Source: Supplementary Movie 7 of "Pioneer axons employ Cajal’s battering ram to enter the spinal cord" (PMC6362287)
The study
The authors film the first (pioneer) axons of dorsal root ganglion (DRG) neurons in living, anaesthetised zebrafish as they grow from the ganglion to the dorsal root entry zone (DREZ), the border between the peripheral nervous system and the spinal cord, and test what actin in the growth cone does there using drugs, laser lesions and photoactivatable Rac1.

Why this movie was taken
It is one of the drug-treatment movies. The fish is Tg(sox10:lifeact-gfp), so sox10-expressing cells, including DRG neurons and their glia, carry Lifeact-GFP, which labels F-actin. Embryos were put in 22 µM paclitaxel, a microtubule-stabilising drug, at 36 h post fertilization; controls received DMSO. Single greyscale panel, confocal z-projection, from a 24-h time-lapse begun at 48 h post fertilization. One frame every 5 min; the printed clock runs from 0 to 595 min. The red circle marks the navigating pioneer axon. No scale bar is shown.

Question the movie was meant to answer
How do actin distribution in the growth cone and the path of the pioneer axon change over time in a paclitaxel-treated animal?

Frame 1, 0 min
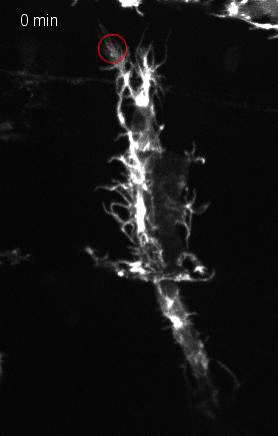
The dorsal root ganglion (DRG) is sending its pioneer axon dorsally toward the DREZ, where the axon must cross from the periphery into the spinal cord. Its growth cone normally steers by extending actin-bundled filopodia and broader actin sheets, while microtubules consolidate the axon behind them. Crossing a basement membrane and glial boundary probably needs more than ordinary crawling: invasive cells elsewhere concentrate F-actin into protrusive, matrix-degrading structures. The cord lies medial to the growth cone, so entry itself would run in depth, along the viewing axis, rather than further dorsally. Paclitaxel stabilises microtubules without directly targeting actin. In regenerating DRG axons it prolongs such F-actin concentrates and lets axons enter the cord [PMC6996490], so the treatment probably asks whether promoting these structures changes when and where the axon enters.

At clock zero the circled growth cone is already extended beyond the bright cells, at the dorsal end of the column. Its Lifeact signal is dim and spread out, with fine filopodia and no compact actin focus, so it looks exploratory rather than visibly invasive. Just beside it, a much brighter process bears a spray of filopodia; sox10 marks both neurons and glia, so its identity is uncertain. Cells along the column also carry branched, F-actin-rich protrusions, showing that the drug has not abolished actin assembly. One frame cannot show whether the axon is advancing, nor exactly where the DREZ lies.

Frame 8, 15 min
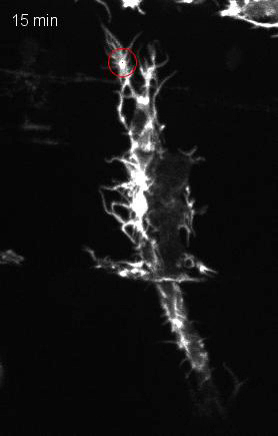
The pioneer growth cone is gathering F-actin into a compact core at its base while its dorsal climb pauses. The diffuse Lifeact signal first gains a bright point at the neck of the growth cone, and by 15 min this is an intense centre with a fan of sharper filopodia running dorsally from it. The circle has shifted back to this centre, but the filopodial tips reach about as far as before, so the axon is probably redistributing actin rather than retracting as a whole. New polymerisation, or myosin-driven inward flow that bundles existing filaments, could do this; partial collapse of the growth cone could also raise the density. The study's untreated growth cone makes the same switch, from a diffuse fan to a compact focus, at the DREZ, so this may be the start of an invasive structure, here forming ventral to where the filopodia had already reached. Whether it is depends on whether it persists and is followed by growth inside the cord.

The neighbouring process goes the other way: its dense F-actin dims and its filopodial spray thins, so the growth cone's gain is local rather than a general brightening.

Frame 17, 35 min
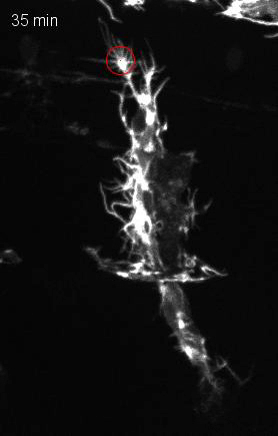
The pioneer growth cone stays in place and keeps its F-actin concentrated. The actin centre loosens slightly at about 20-25 min, then becomes compact and brighter than before by 30-35 min, so it is probably being rebuilt continually rather than held as a fixed structure. Its protrusions change from a mainly dorsal fan to short spikes radiating all round, with fine filopodia reaching sideways, while the long dorsal filopodia fade. Pioneer axons elsewhere stop climbing before they enter the cord [PMC5397050], so a halted growth cone with a persistent focus is compatible with early invasion. A simple stall would look similar, because any inward push would run in depth.

Behind it, a straight process now links the growth cone to the bright node in the column, while the strand that ran alongside has separated and ends short of it. Further ventrally, the sox10 cells shift their actin patches and turn over side protrusions without moving away, so actin dynamics remain active under paclitaxel.

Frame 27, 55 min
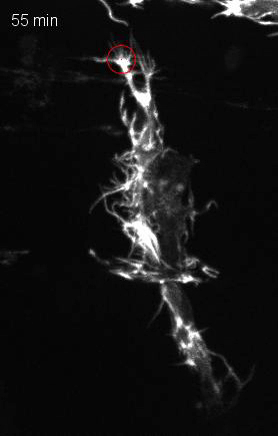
The pioneer growth cone still holds its position while its F-actin centre enlarges, and it sends out its first strong sideways protrusion, along the cord's long axis. The radial spikes of 35 min give way to a short dorsal fringe and this one protrusion, whose base thickens by 50-55 min. Probably actin bundles are being reinforced there, as if that filopodium had found some adhesion, but the growth cone has not followed it. The focus has now lasted about 40 min. Persistence alone does not show invasion, but neither does the lack of a dorsal push argue against it, since entry would run in depth.

The node behind it lengthens into the fork of a V, with one arm to the growth cone and the other to the neighbouring process, so the two may be branches of one cell, though overlap is possible.

Ventrally, a sox10 cell rearranges its dense actin into straight bundles directed ventrally, while nearby cells extend new long, thin protrusions. Paclitaxel has therefore not blocked actin-based protrusion.

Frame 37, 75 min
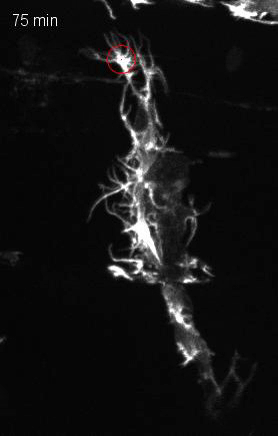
The pioneer growth cone keeps building its F-actin centre while its dorsal probing revives. The centre, now about an hour old, holds its place and its brightest part grows by roughly a third, while the short dorsal fringe lengthens into several separate filopodia, most clearly by 70-75 min. The strong sideways protrusion of 55 min splays into a fainter, forked end. That weakens the idea that it had found firm adhesion, since a loaded filopodium would more likely thicken or draw the growth cone along. The centre could be feeding these filopodia, pressing inward on the cord boundary, or both; a projection along the axis of entry cannot tell.

Behind it, the bright node shrinks in place to a thin fork, so its actin probably disassembles or spreads locally rather than travelling into the growth cone. The strand that had ended short now appears to reach the growth cone's neck, leaving the axon's route back uncertain.

Ventrally, one sox10 cell narrows its actin into a tapered bundle, transverse protrusions shorten and clump, and another cell regroups its patches into two clusters: active remodelling without migration.

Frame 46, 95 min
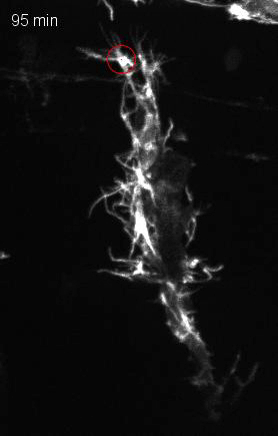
The pioneer growth cone keeps its core at the same site while its probing shifts from dorsal to sideways again. Its dorsal filopodia reach further at 80-85 min, then become thin and faint, and the F-actin centre narrows to a smaller, still intense core. Meanwhile the splayed sideways protrusion re-forms as a straighter, brighter bundle, so its loosening at 75 min was not a lasting loss. The growth cone still does not follow it, which suggests repeated exploration along the cord's long axis from a fixed base. The core has now lasted about 80 min. In regenerating DRG axons paclitaxel stretches such concentrates from about 40 to about 110 min [PMC6996490], so this persistence would fit a stabilised invasive structure, though one animal cannot show that the drug caused it.

The neighbouring process regains dense F-actin and a spray of filopodia by 90-95 min, so local actin assembly there is reversible.

Ventrally, one sox10 cell reorganises patches lying across it into bundles running along its length. A blunt, actin-rich protrusion dorsal to it thins into a longer filopodium, and the tapered bundle forks, all without cell migration.

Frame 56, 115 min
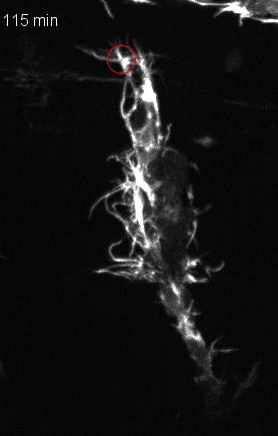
The pioneer growth cone's F-actin core dips without dispersing. Its brightest part falls to about half its 75-min extent by 110-115 min, the dorsal filopodia are a short, faint fringe, and the sideways bundle persists but thins. The remaining core is still compact and clearly brighter than the diffuse growth cone of the start, so after about 100 min this looks like a fluctuation in a lasting structure. Turnover that briefly outpaces assembly, or contraction, could do this; a dip alone does not argue against invasion.

In the neighbouring process, F-actin builds up in the shaft from about 105 min, at the site of the earlier bright node, while the spray at its tip thins. Rearward actin flow could link the two, but separate local assembly and disassembly would look the same.

Ventrally, the forked bundle resolves into one tapered cable. Beneath it, a hooked protrusion lengthens and curls while the dense actin at its base loosens into several strands, as if the patch were being rebuilt into filopodial bundles. The most ventral cell's actin shifts toward its ventral end, and a new side filopodium appears there by 110 min, so protrusion remains active under paclitaxel.

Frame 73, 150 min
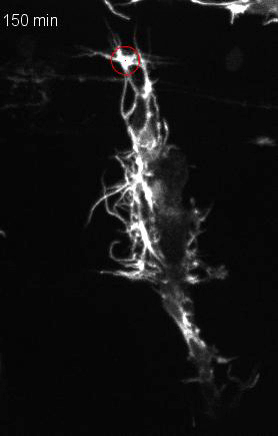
The pioneer growth cone rebuilds its F-actin centre at the same site, larger than before. The core is still loose at about 125 min, then brightens from 135 min into a star-shaped mass by 145-150 min, with longer dorsal filopodia and fine sideways ones reaching both ways along the cord's axis. The weakening at 115 min was therefore a trough, not the start of a lasting decline. Filopodia lengthen in several directions as the core grows, so renewed assembly is probably feeding both core and filopodia; whether the core also presses inward stays hidden in depth.

The neighbouring process loses most of its shaft actin over the same period, and its tip now abuts the enlarged core. Actin could be redistributed if they are branches of one cell, but overlap could also add to the core's brightness.

Ventrally, the actin cable frays at its end by 120-125 min, then re-forms as a tapered bundle reaching further ventrally. A cell below extends a curved side filopodium by 125 min and withdraws it by 135 min, so protrusions still turn over within minutes under paclitaxel.

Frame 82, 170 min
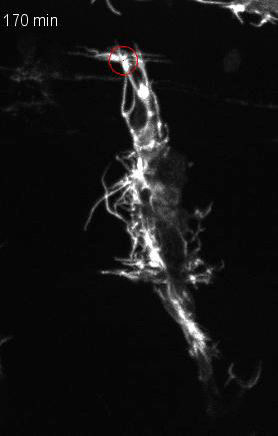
The pioneer growth cone's core shrinks again, but only partly. Its star-shaped F-actin mass holds to about 160 min, then loses roughly a quarter to a third of its brightest area by 165-170 min and becomes uneven, leaving a dense spot in place, as the long dorsal filopodia shorten to a stubby fringe. The sideways filopodia persist on both sides, so the remaining protrusions lie mostly along the cord's long axis. This shallower dip suggests continual rebuilding of one lasting structure rather than collapse and restart.

As the core weakens, actin condenses into a compact node in the neighbouring process, reversing its recent loss there. This alternation could reflect a shared actin pool if these are branches of one cell, but independent cycles would look alike.

Ventrally, the tapered cable piles actin into a wedge at its ventral end by 160-165 min, probably by local assembly or contractile bundling. The hooked protrusion beside it uncurls and shortens, and the most ventral cell loses its side filopodia while aligning its actin lengthwise. Remodelling continues under paclitaxel without visible migration.

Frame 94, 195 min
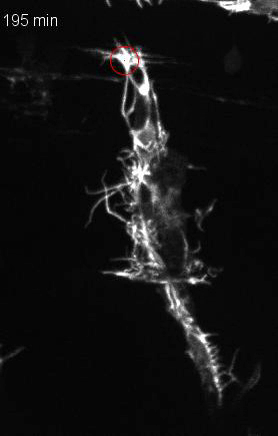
The pioneer growth cone enlarges its F-actin centre to the greatest extent so far. Dorsal filopodia lengthen first, at 175-185 min, while the core is still uneven and partly open; the core then becomes compact and bright by 190-195 min as those filopodia shorten. Inward flow of filopodial actin could contribute, but new assembly at the centre would look the same. The node in the neighbouring process stays bright during this recovery, weakening my idea that the two alternate over a shared actin pool. About three hours in, the core still fluctuates at one site; the growth cone neither climbs nor withdraws toward its cell body.

Ventrally, the most ventral sox10 cell relocates its actin within 10-15 min: the dense wedge breaks into puncta at 175 min, then F-actin lines the tip and one edge, which carries a comb of short filopodia by 185-195 min. The dim cell body already reached about this far, so this is probably a travelling cortical assembly wave rather than migration. Paclitaxel has clearly not frozen actin turnover.

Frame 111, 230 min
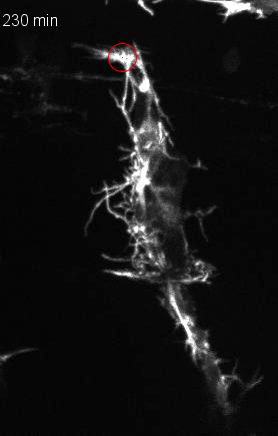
The pioneer growth cone sustains a large F-actin centre throughout this interval and becomes lopsided along the cord's long axis. The core spreads toward one side, where sideways filopodia gather into a thick, tapering bundle; those on the opposite side fade by 215-230 min, and the dorsal fringe stays short. Actin assembly or bundling is probably being reinforced toward one longitudinal direction, as if the growth cone were choosing a side before extending. Whether it is still outside the cord or already entering stays hidden in depth. Behind the growth cone, a short side protrusion stands out from the axon strand by 230 min.

Ventrally, loose actin strands in one sox10 cell condense into a single cable by 205-210 min, which then reaches further ventrally. The cell ahead of it concentrates its comb of filopodia into a cluster that moves toward the tip and has mostly dimmed by 230 min. That cell's dim body ends at about the same ventral limit throughout, so the cluster is travelling along a cell that stays put.

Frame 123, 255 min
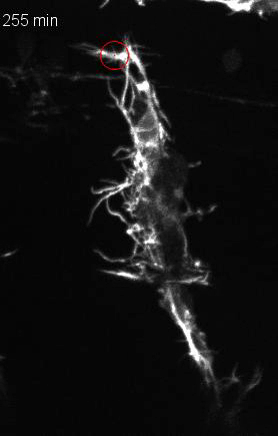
The pioneer growth cone begins to move its F-actin out of the core and into the sideways bundle. The broad core holds to about 240 min, then narrows sharply by 250 min and partly recovers by 255 min, while the bundle joined to the axon's neck brightens and its dense part reaches slightly farther. The circle shifts onto this bundle, but the filopodial tips reach no further, so actin is probably filling an existing protrusion rather than extending a new one. A side protrusion from the axon strand lengthens dorsally, so the shaft can still extend protrusions under paclitaxel.

The neighbouring process thickens with F-actin up to where it meets the growth cone. Behind its persistent node, a cell body sharpens into a teardrop with an actin-lined ventral edge and a process tapering toward the node. That process may therefore belong to this cell, perhaps a second DRG neuron, which weakens my idea of two branches of one cell.

Ventrally, a dense actin mass opens into loose strands and loops, while the most ventral cell's body dims and becomes hard to follow.

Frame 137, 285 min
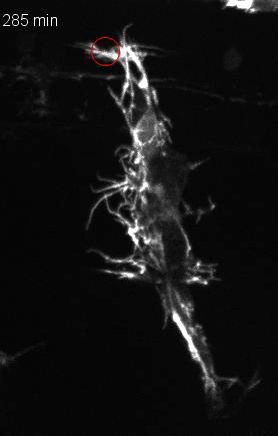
The pioneer growth cone keeps its F-actin in the sideways bundle and, for now, makes no visible net advance. The circle follows the bright part of the bundle a little farther from the axon's neck, but its filopodial tips reach no farther, so this is again probably redistribution within an existing protrusion. By 280-285 min one long, curved dorsal filopodium rises from the neck, and the opposite sideways filopodia lengthen. F-actin also gathers again at the neck, where the neighbouring process joins, so the site of the original core is still active and is supporting protrusion in several directions. The axon strand's side protrusion shortens, so its earlier extension was not a stable branch.

The teardrop cell becomes a more distinct oval as its thick ventral actin edge breaks into a thin, patchy rim, probably by cortical disassembly, while its node persists.

Just ventral to it, a dense actin patch opens into curled protrusions. The most ventral cable loses actin at its dorsal end and gains it toward its tip, where a side protrusion strengthens. Local assembly could do this without the cell migrating.

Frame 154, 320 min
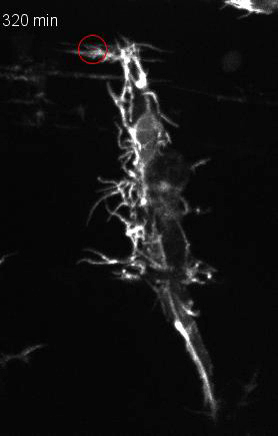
The pioneer growth cone is now extending along the cord's long axis. From about 300 min its dense bundle opens into a fan of fine filopodia, their tips reach farther from the axon's neck than before, and actin fills in behind them. My reading of simple redistribution within a fixed protrusion therefore no longer holds. The tip's F-actin becomes more diffuse, as in an exploring growth cone, while a patch of dense actin remains at the neck, where the core formed. Longitudinal growth from such a core is how the study's untreated pioneer axon proceeds as it enters the cord, so entry may be under way here, though depth stays hidden. The long dorsal filopodium gives way to short spikes at the neck.

The neighbouring process packs actin into a brighter, rounded node. The oval cell's dorsal process bends away short of it and extends ventrally, after a thin bridge to the axon strand appears at 305-310 min and is lost by 320 min. This weakens the idea that the node belongs to this cell.

The most ventral cable straightens and reaches farther ventrally as its tip's side protrusion fades, so polarised protrusion continues under paclitaxel.

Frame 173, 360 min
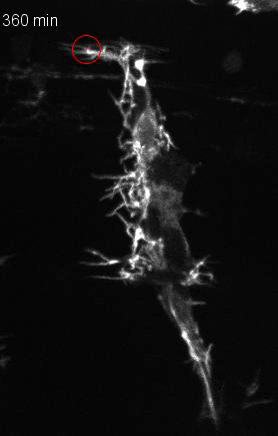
The pioneer growth cone finally loses its F-actin core at the neck while its sideways arm fills in. The neck stays bright to about 340 min, then its dense actin breaks into loops and has largely gone by 360 min, ending a concentration that lasted more than five hours. Over the same period dense F-actin in the arm moves about a quarter farther from the neck, alternating between a bundle and a looser fan, while the leading filopodia reach little beyond their 320-min limit. The actin is therefore probably shifting from core to arm, as happens when the untreated pioneer's core disperses into longitudinal branches; no dorsal push appears, and depth stays hidden.

In the neighbouring process, F-actin gathers into a second bright node dorsal to the first by 360 min, probably by local assembly or a pulse travelling along the shaft. The oval cell now tapers through a faint process to these nodes. The process that bent away re-forms its bridge to the axon strand at 325-330 min, then withdraws down the cell's flank, so it was probably a separate protrusion; my doubt that the node belongs to this cell now looks weaker.

The most ventral cable's dense actin shifts ventrally and regains a side protrusion, while its tip stays put: redistribution under paclitaxel, without clear migration.

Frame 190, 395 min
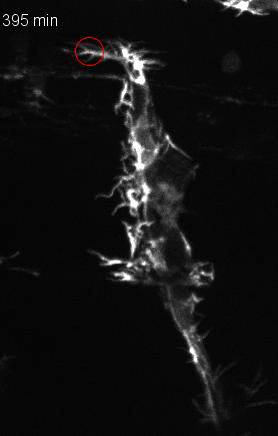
The pioneer growth cone's sideways arm pauses while actin returns to the axon's neck. The arm's bundle cycles between a bright point and a loose fan until about 385 min, then thins to a single strand with short side filopodia, and its dense part gains no ground. F-actin instead builds at the neck: the neighbouring process's two nodes fuse by 375-380 min, then spread dorsally to meet the neck, where a spray of filopodia appears by 395 min and points mainly along the cord's axis, opposite to the first arm. Shared or flowing actin could explain this, but so could local assembly in two overlapping cells. A second longitudinal arm may be starting here.

The oval cell rebuilds its ventral actin rim and sends a long, straight filopodium along the border of the dim cell below it. Mid-column, the strand linking two actin clusters breaks after about 375 min, leaving a tapered wedge, probably through local disassembly or retraction. The most ventral cable dims while fine filopodia splay around its tip, so protrusions keep turning over under paclitaxel.

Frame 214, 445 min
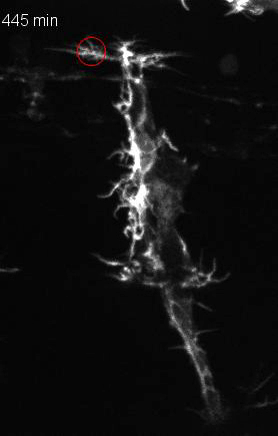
The pioneer axon now has growing protrusions in both directions along the cord's long axis. The first arm's strand thickens again at about 420-425 min, then frays by 445 min into a short, bushy cluster with one long, fine filopodium reaching farther than at 395 min; the cluster itself has not moved out. On the opposite side, filopodia from the neighbouring process lengthen into a spray by about a third as its fused node drains to a small spot, possibly because the actin moves outward or is disassembled and reused. DRG axons normally branch into anterior and posterior arms once inside the cord, as the study's untreated pioneer does, so this T is the best sign yet that entry has occurred. It is not proof, since depth is hidden and two cells may contribute.

F-actin fills the axon strand into a straighter, more continuous link to the neck by 435-445 min. The oval cell's long filopodium shortens to a hook. Mid-column, the wedge opens into loops and rejoins the cluster above, so that break was reversible. Ventrally, the cable loses its bright patch and splayed tip filopodia while new side filopodia appear, without clear migration.

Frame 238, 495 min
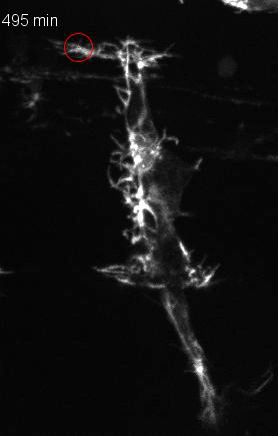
The pioneer axon's first arm starts to lengthen along the cord's axis. Its bushy cluster stays put until about 470 min, condenses into a bright F-actin point at 485 min, then spreads outward as an elongated bundle by 495 min, so that dense actin lies nearly half as far again from the neck as at 445 min. It moves into ground its fine filopodia had already reached, as if they scout the path and denser actin follows. Actin loops now bridge the gap back to the neck, suggesting consolidation of that arm. The neck's dense core meanwhile opens into a meshwork and the opposite spray shortens slightly as its F-actin thickens; depth remains hidden.

Behind it, the axon strand grows zigzag side protrusions by 460-470 min, then dims, so its continuous actin link was transient. Mid-column, a long side filopodium bends into an arc, and the lowest loops lose their link to the transverse protrusions, whose filopodia on one side align into a parallel fan. The ventral cable's bright patch fades by 485 min as another forms farther ventrally, probably by separate assembly.

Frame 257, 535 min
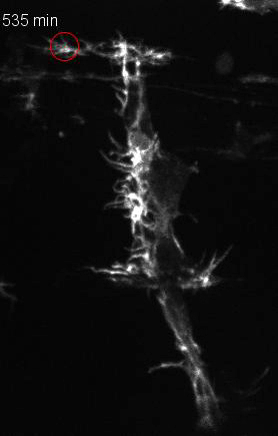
The pioneer axon's first arm keeps lengthening along the cord's axis. Its actin-rich cluster moves farther from the neck in small steps, and from about 515 min fine filopodia reach beyond the earlier tips. With the outward shift that began at about 470-485 min, this is sustained, if slow, growth of the arm rather than renewed probing of old ground.

The opposite arm splays into long, forked filopodia by 510-520 min, then fills with F-actin as they shorten, perhaps also consolidating. The T-shape is stronger and increasingly resembles the paired longitudinal branches of an axon that has entered the cord; the neck bears only short dorsal spikes. Depth, which would prove entry, remains hidden.

Mid-column, diffuse actin clouds appear inside the large dim cell at 500-510 min and fade by 525 min, probably transient cytoplasmic or cortical assembly. Ventrally, the cable's bright patch sprouts side filopodia, one lengthening by 520 min and persisting, while the patch disperses into separate strands. Actin there may be feeding the new protrusion, though local disassembly would look similar.

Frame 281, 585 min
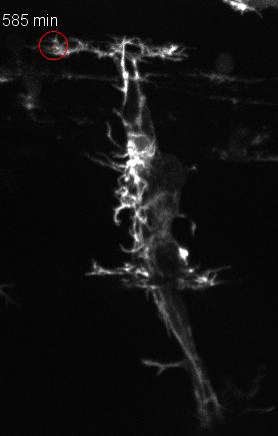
The pioneer axon lengthens both arms of the T along the cord's axis. The first arm's leading cluster creeps farther from the neck, and by 575-585 min F-actin fills this ground and puts up short spikes. The tips stay within reach of the filopodia seen at 535 min, so filopodia probably scout the path and actin follows. The loops behind the cluster become a more continuous arm. The opposite arm gains more over the same time, its dense actin extending by about a third. The neck raises a longer dorsal filopodium at 550-565 min, but it shortens again. Two arms growing from a fixed neck is the pattern of the untreated axon inside the cord; the remaining gap is depth, which this projection cannot show.

On the large dim cell's flank, a thin filopodium thickens into a sheet-like blade by 560 min, then contracts to a dense knob, probably through local assembly followed by retraction or collapse. An arched filopodium beside it extends, then mostly withdraws.

Ventrally, the cable's patch gives way to straight strands. Its side filopodium shrinks by 550 min and then regrows forked, so it was not as stable as I suggested.

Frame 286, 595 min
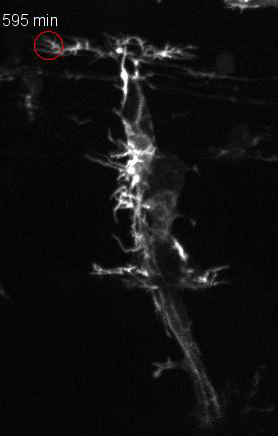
The pioneer axon ends the movie as a T, with both arms still exploring along the cord's axis. The first arm's F-actin cluster opens into a fan of fine, outward-pointing filopodia, while actin gathers in the arm just behind, and its reach changes little. The opposite arm also lengthens its filopodia. At the neck, actin condenses into a bright spot beside an arched loop, and the strand below thickens, but neither produces a dorsal push.

On the large dim cell's flank, the dense knob stretches into a straight rod by 590 min and stays so, showing that its earlier contraction was reversible. The ventral side filopodium retracts into a short, curled fork.

Over ten hours, the growth cone formed an F-actin core almost at once, kept it at one site for more than five hours with partial dips, then replaced it with two longitudinal arms. The untreated axon goes from core to arms in the same order as it enters the cord, and paclitaxel is known to promote early entry [PMC9207214], so entry probably succeeded here. Paclitaxel thus spares actin turnover and does not prevent invasion; that it hastened the core is likely but needs the DMSO control, and the crossing itself needs depth.

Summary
Growth cones probe with actin filopodia, while microtubules normally consolidate the axon behind them. Here the pioneer growth cone starts dim and diffuse (0 min), then concentrates F-actin into a compact core by 15 min. The core stays at one site for more than five hours. It dips to about half its extent at 110-120 min and less at 165-170, peaks at 195-230, and disperses only between about 340 and 360 min. Meanwhile filopodia shift from dorsal to sideways, along the cord's long axis. From about 240 min F-actin fills one sideways arm, which extends in bouts (300-360 min, then 470-595) while the neck stays put. An opposite arm builds from about 360 min, giving a T by 445 min that is still widening at 595. The sox10 cells below remodel cables and filopodia throughout, so actin remains dynamic under paclitaxel.

The axon does not climb after 15 min, but that is not failure: the cord lies in depth, and pioneer axons stop climbing before they enter [PMC5397050]. Core, then two opposed longitudinal arms, is the order seen in the study's untreated axon as it enters. Entry is therefore the likeliest reading here.

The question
The movie answers most of it. Actin changes from diffuse (0 min) to a fluctuating, long-lived core (15 to about 340 min), then to a distributed pattern along two arms (360-595 min). The circled path is a short step back to the core, a halt of about four hours, then longitudinal growth; the first arm's dense part nearly doubles in length between 445 and 595 min. The core forms ventral to where the filopodia had already reached, which fits early invasion short of the usual site, though the DREZ is not labelled. Published work agrees: paclitaxel-treated pioneers enter about 2.3 h after axon initiation instead of 4.5 h [PMC9207214], and it prolongs such concentrates in regenerating axons [PMC6996490]. By contrast, the Src-inhibited axon (Movie 6) forms no lasting compact core. Two cautions remain. The untreated core in Movie 2 also lasts about five hours by its clock, so duration alone does not reveal the drug. And short side branches appear in the Src-inhibited animal too, so a T without depth is not proof of entry.

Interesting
1. The core dims and recovers over tens of minutes (about 75-195 min) without dispersing. This could reflect repeated pushes against the boundary, or feedback between actin assembly and contraction. I am confident of the fluctuation, but not of its cause or regularity. Faster volumetric imaging with a myosin reporter, a basement-membrane label and DMSO controls could separate these.

2. The second arm builds as the neighbouring process fuses its nodes and meets the neck (375-445 min), just after the core disperses. It may be a branch of the pioneer, or a second axon or glial process using the same entry site. I am unsure which. Sparse neuronal labelling or photoconversion of one cell would tell.

3. Transverse protrusions from the sox10 column stay at one level for ten hours, although their filopodia constantly turn over. A similar band lies at the base of the ganglion in the Src-inhibited animal, so paclitaxel is unlikely to cause it. It may mark a tissue boundary, perhaps the horizontal myoseptum, or a stable adhesion site; that explanation is a guess. Laminin and tissue-boundary labels, followed by local ablation, could test it.

